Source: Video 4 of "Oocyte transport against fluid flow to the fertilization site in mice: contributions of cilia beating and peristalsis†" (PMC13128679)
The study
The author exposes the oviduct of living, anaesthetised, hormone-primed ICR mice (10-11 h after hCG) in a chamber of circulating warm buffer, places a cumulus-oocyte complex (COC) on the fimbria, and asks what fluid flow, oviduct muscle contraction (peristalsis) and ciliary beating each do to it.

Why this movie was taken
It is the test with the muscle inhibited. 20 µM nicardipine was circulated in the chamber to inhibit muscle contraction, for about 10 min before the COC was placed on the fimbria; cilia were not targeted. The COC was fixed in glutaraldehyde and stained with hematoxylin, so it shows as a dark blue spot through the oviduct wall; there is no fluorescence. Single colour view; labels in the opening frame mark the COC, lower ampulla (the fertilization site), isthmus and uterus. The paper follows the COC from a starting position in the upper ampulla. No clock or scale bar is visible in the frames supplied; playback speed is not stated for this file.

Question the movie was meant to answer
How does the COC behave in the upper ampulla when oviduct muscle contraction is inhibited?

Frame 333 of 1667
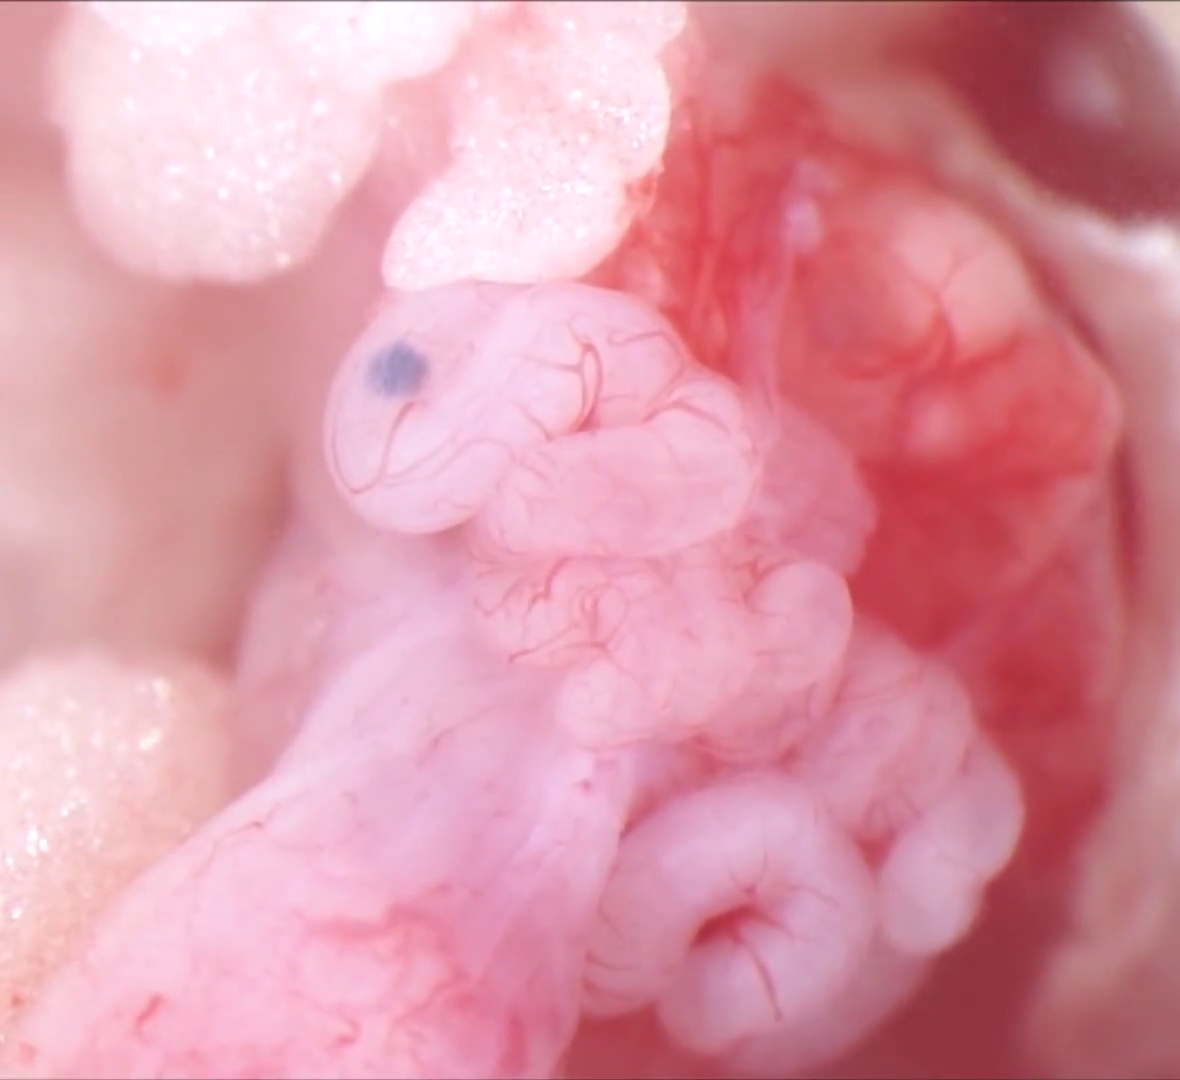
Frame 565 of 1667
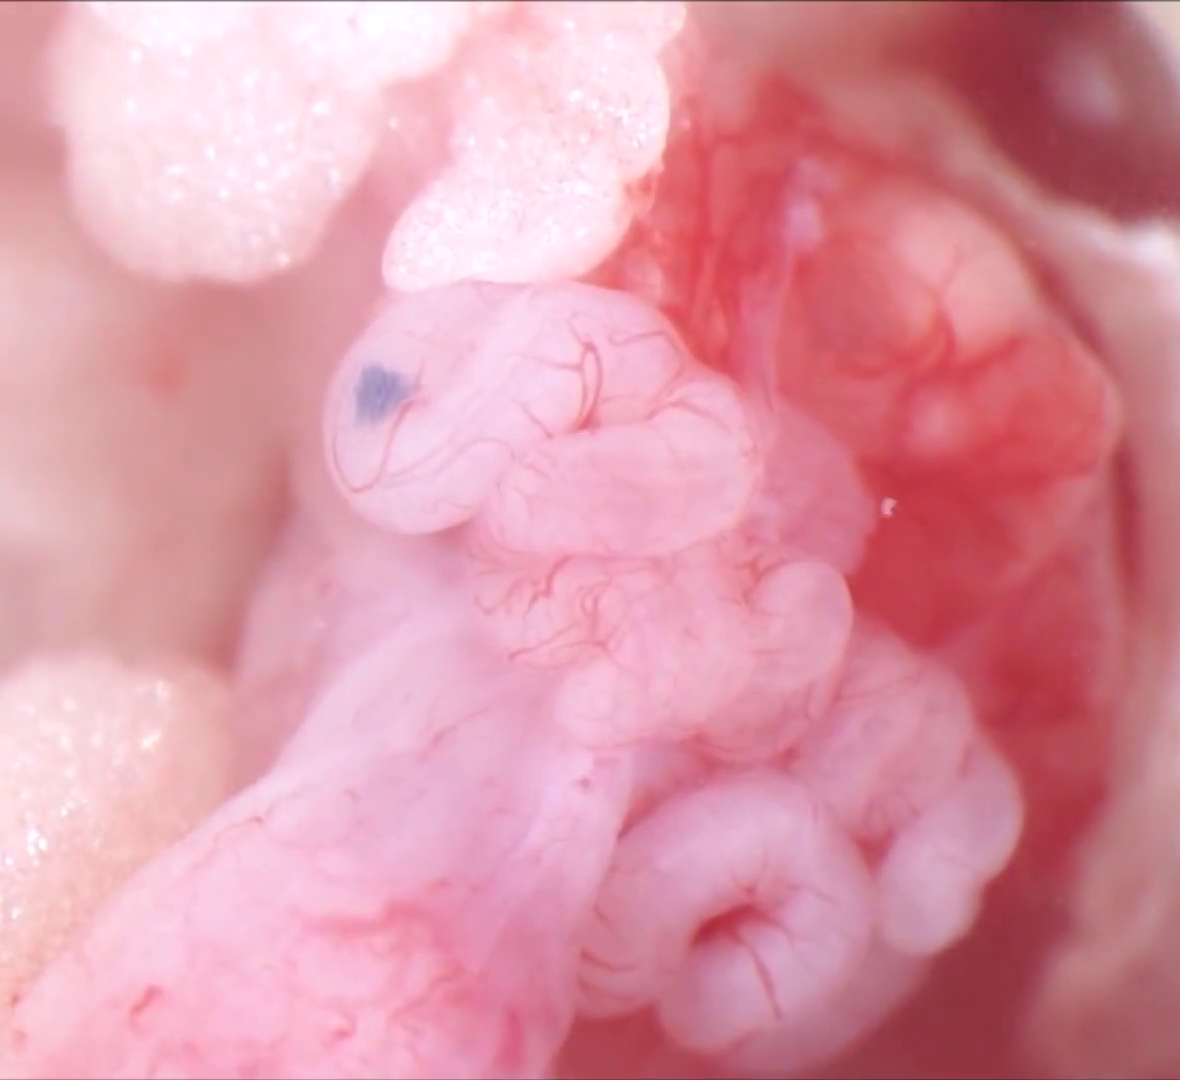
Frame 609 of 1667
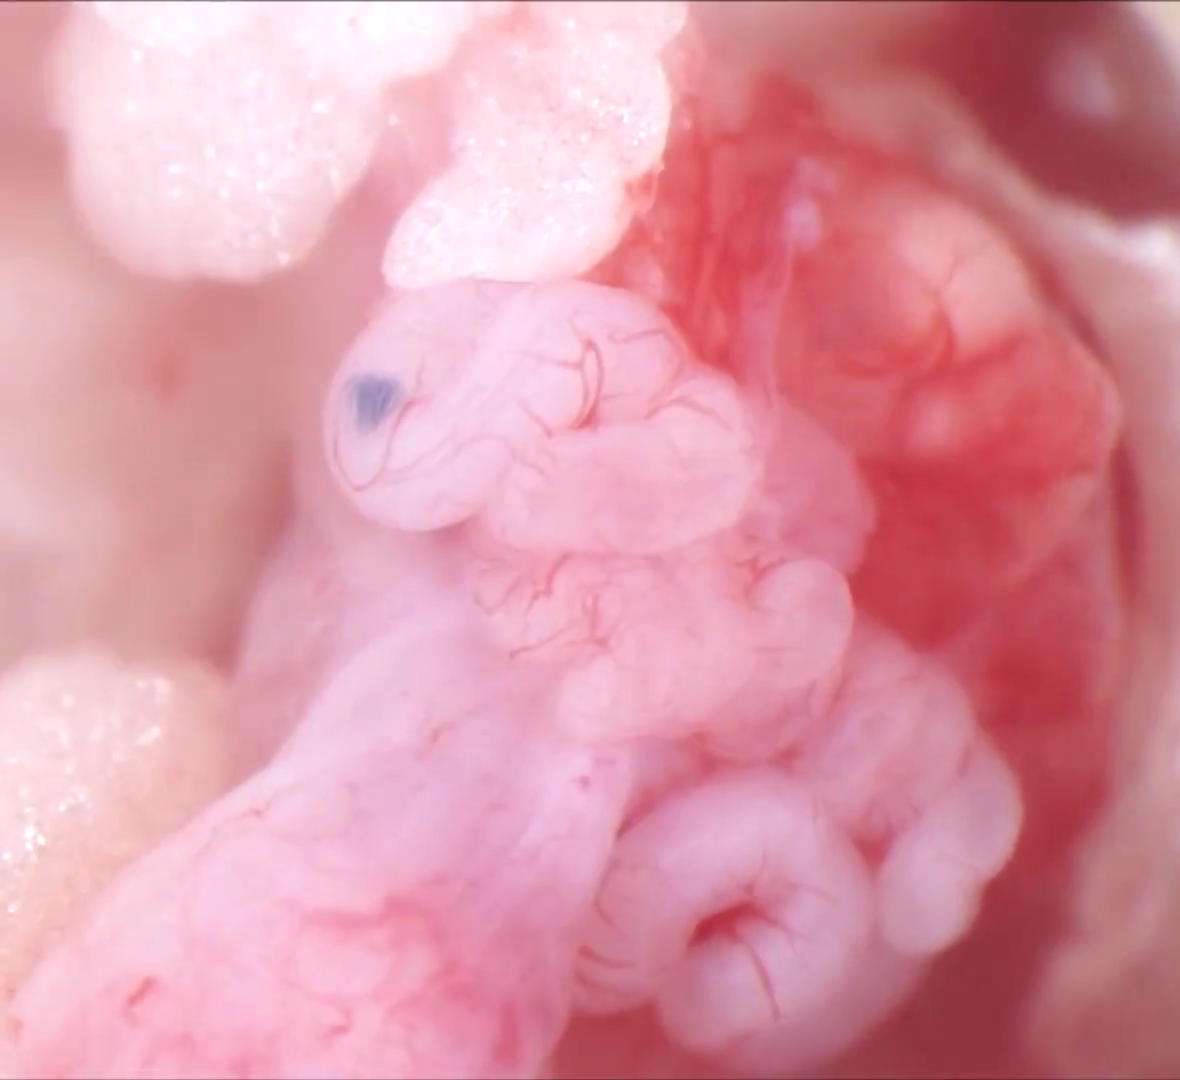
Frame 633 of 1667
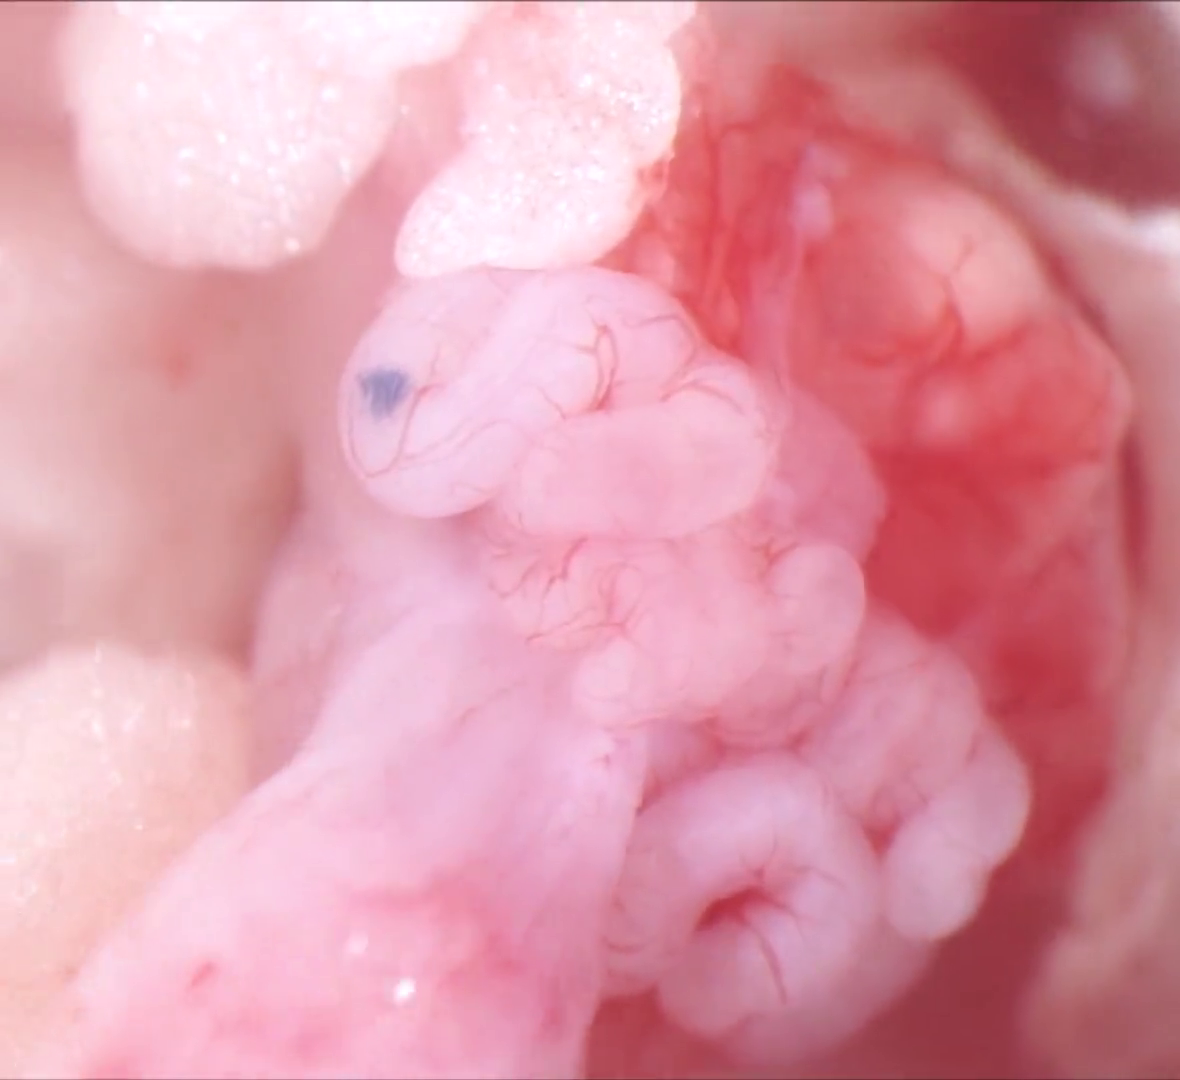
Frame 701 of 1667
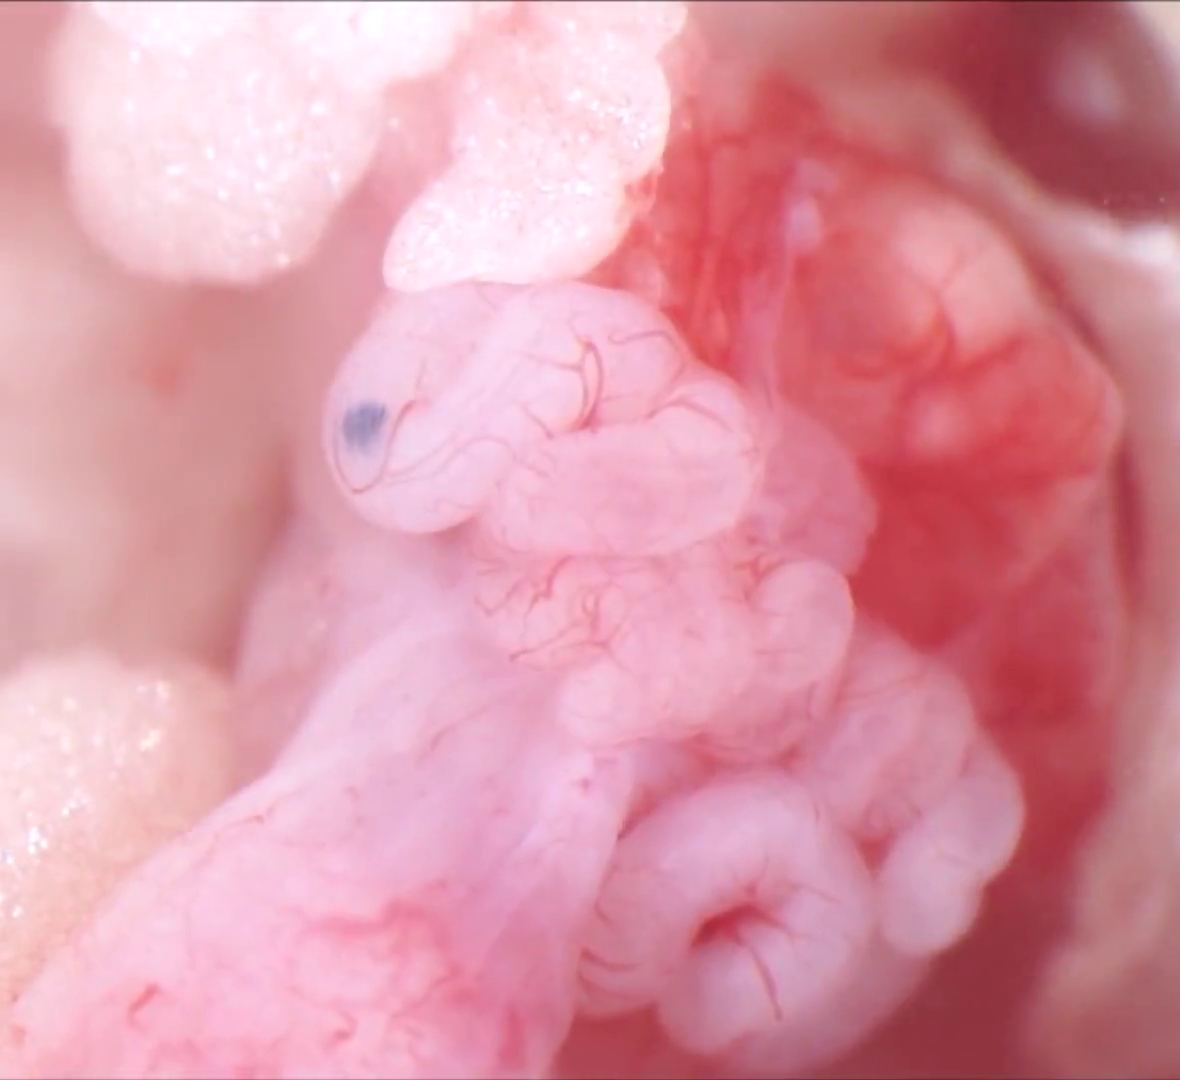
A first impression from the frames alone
Two modes of transport: steps at the breathing lurches where the COC is held up, near-continuous gliding where it is free. Frames: the whole tract lurches about every 34 frames, probably from breathing. In the slow stretches (about 370-535 and 1300-1433) nearly all of the COC's gain relative to the wall vessels appears across these lurches. In the fast stretch (about 873-1149) it also moves well while the tract is still. It is never left behind its earlier position. Inference: the COC sticks to or is caught among folds, a directed pull (probably cilia) keeps it loaded, and each shake lets it slip forward. Blocking the muscle therefore does not remove all mechanical input, a confound the background does not mention. The companion cilia-stopped movie, as recorded in the summary, showed no net advance although the tract moved, so shaking alone is probably not enough.

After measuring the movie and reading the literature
Egg glides between breaths, slightly faster at them
With the oviduct muscle blocked, the egg mass in this one movie creeps forward in every measured pause between regular (probably breathing) lurches, even where it is slowest; it gains a little more across most lurches, but part or all of that extra may be tissue or image settling.

Two tests the claim needs could not be run: no footage pauses ventilation, and I did not track the COC in the cilia-stopped movie. A third, whether the COC stalls between lurches, came out against the claim.

The first reader proposed that, with the oviduct muscle blocked, the cumulus-oocyte complex (COC) is held up in places and slips forward only when the tract lurches. I registered the wall vessels, tracked the COC and separated pauses from lurches.

The lurches are real and regular: 45, about every 33 frames. Aligned to Fig. 3C they run at roughly 43 per minute, which suits breathing under isoflurane and is far above the roughly 7 contractions per minute of untreated oviducts. Breathing is still inferred.

The COC moves forward relative to the wall in 43 of 43 pauses, including 9 of 9 in the slow stretches; 8 of those 9 exceed twice the wall noise. Slow-stretch speeds are about 2.0 and 3.5 px per 30 frames in pauses and 3.7 and 5.7 across lurches; in the fast stretch both are about 28. Lurch windows hold 73% of slow-stretch gain in 62% of the time, not nearly all.

What remains is a small excess, about 1.2 px per lurch, in 20 of 22 cycles before frame 870 and 8 of 9 slow cycles, against 4 of 7 fast ones. It does not follow image-change size at the lurch. It halves when the still window starts later, and the COC creeps more slowly in the first half of each pause than the second in 19 of 22 cycles before frame 870. A decaying image or tissue shift would do this; so would a real nudge followed by a short rest. The data do not separate them. The second slow stretch, where wall residual is near zero, keeps its excess, but that is four cycles in one animal.

In the one-hour nicardipine movie the COC wanders both between and across lurches with no consistent advance. The ink movie also shows motion between lurches, with weak registration. That progress ceased with cilia stopped rests on the paper.

The paper calls the rate 'slow, constant', though its graph shows large speed changes, and its one-per-second sampling cannot resolve the lurch cycle. Another group clamped the exposed oviduct to suppress breathing motion, so that disturbance is known. It is fair to say blocking muscle leaves some mechanical input, but continuous advance in pauses fits the author's view that shaking is not the main propulsive force. A brief ventilation pause would settle the residue.

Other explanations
1) COC stuck and released only by shakes: about 5-10%. For: ratios 1.6-1.8 in slow stretches. Against: it advances in 9 of 9 slow pauses, no full stall.
2) The excess is mainly optical or elastic settling (pose, parallax, focus, tissue recoil after the lurch): about 50%. For: forward jump at lurch onset that partly returns; excess shrinks with a later window; slower first half of the pause. Against: slow-stretch-2 excess persists; wall residual there is at most 0.1 px.
3) A real small forward nudge at each lurch (ratchet or lumen squeeze biased by cilia), followed by a brief pause: about 30%. The same slow-first-half result fits this too, so the data do not separate 2 from 3.
4) Residual muscle contraction causing the lurches: about 5%. Against: Fig. 4A shows about 7 contractions/min untreated and about 0 at 10 min (though the error bar reaches about 2), far below about 43 lurches/min.

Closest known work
PMC4538602 (opened, passages): in vivo mouse oviduct cilia tomography; states that exposed oviducts were clamped to avoid tissue motion from breathing and heartbeat. Same: breathing moves the exposed oviduct, treated as an artefact. Different: the passages read do not relate breathing to COC transport.
PMC13128679 (source, opened in parts): same movie; no phase-resolved analysis.
PMC4450483 (opened, passages): progesterone and mouse OCC transport in vivo; the passages read have nothing on breathing or stepwise motion.
PMC4832340: abstract only, ex vivo particle transport. Dixon et al. (known only through the source Discussion): muscle inhibition stopped COC progress in isolated oviducts.
Left as new: only the unproven small lurch-linked excess. The search was shallow (7 queries).

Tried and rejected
First tracking run timed out. Template (Lucas-Kanade) tracking of the COC diverged and was discarded, so the centroid result lacks an independent tracker ('lk' rows). Frames 1440-1545 kept out of the mechanism argument because the COC is half hidden. Movie 3 registration (about 0.6-0.9) too weak for an excess estimate; movies 1 and 5 not tracked because of tissue movement, field shifts and speed changes.

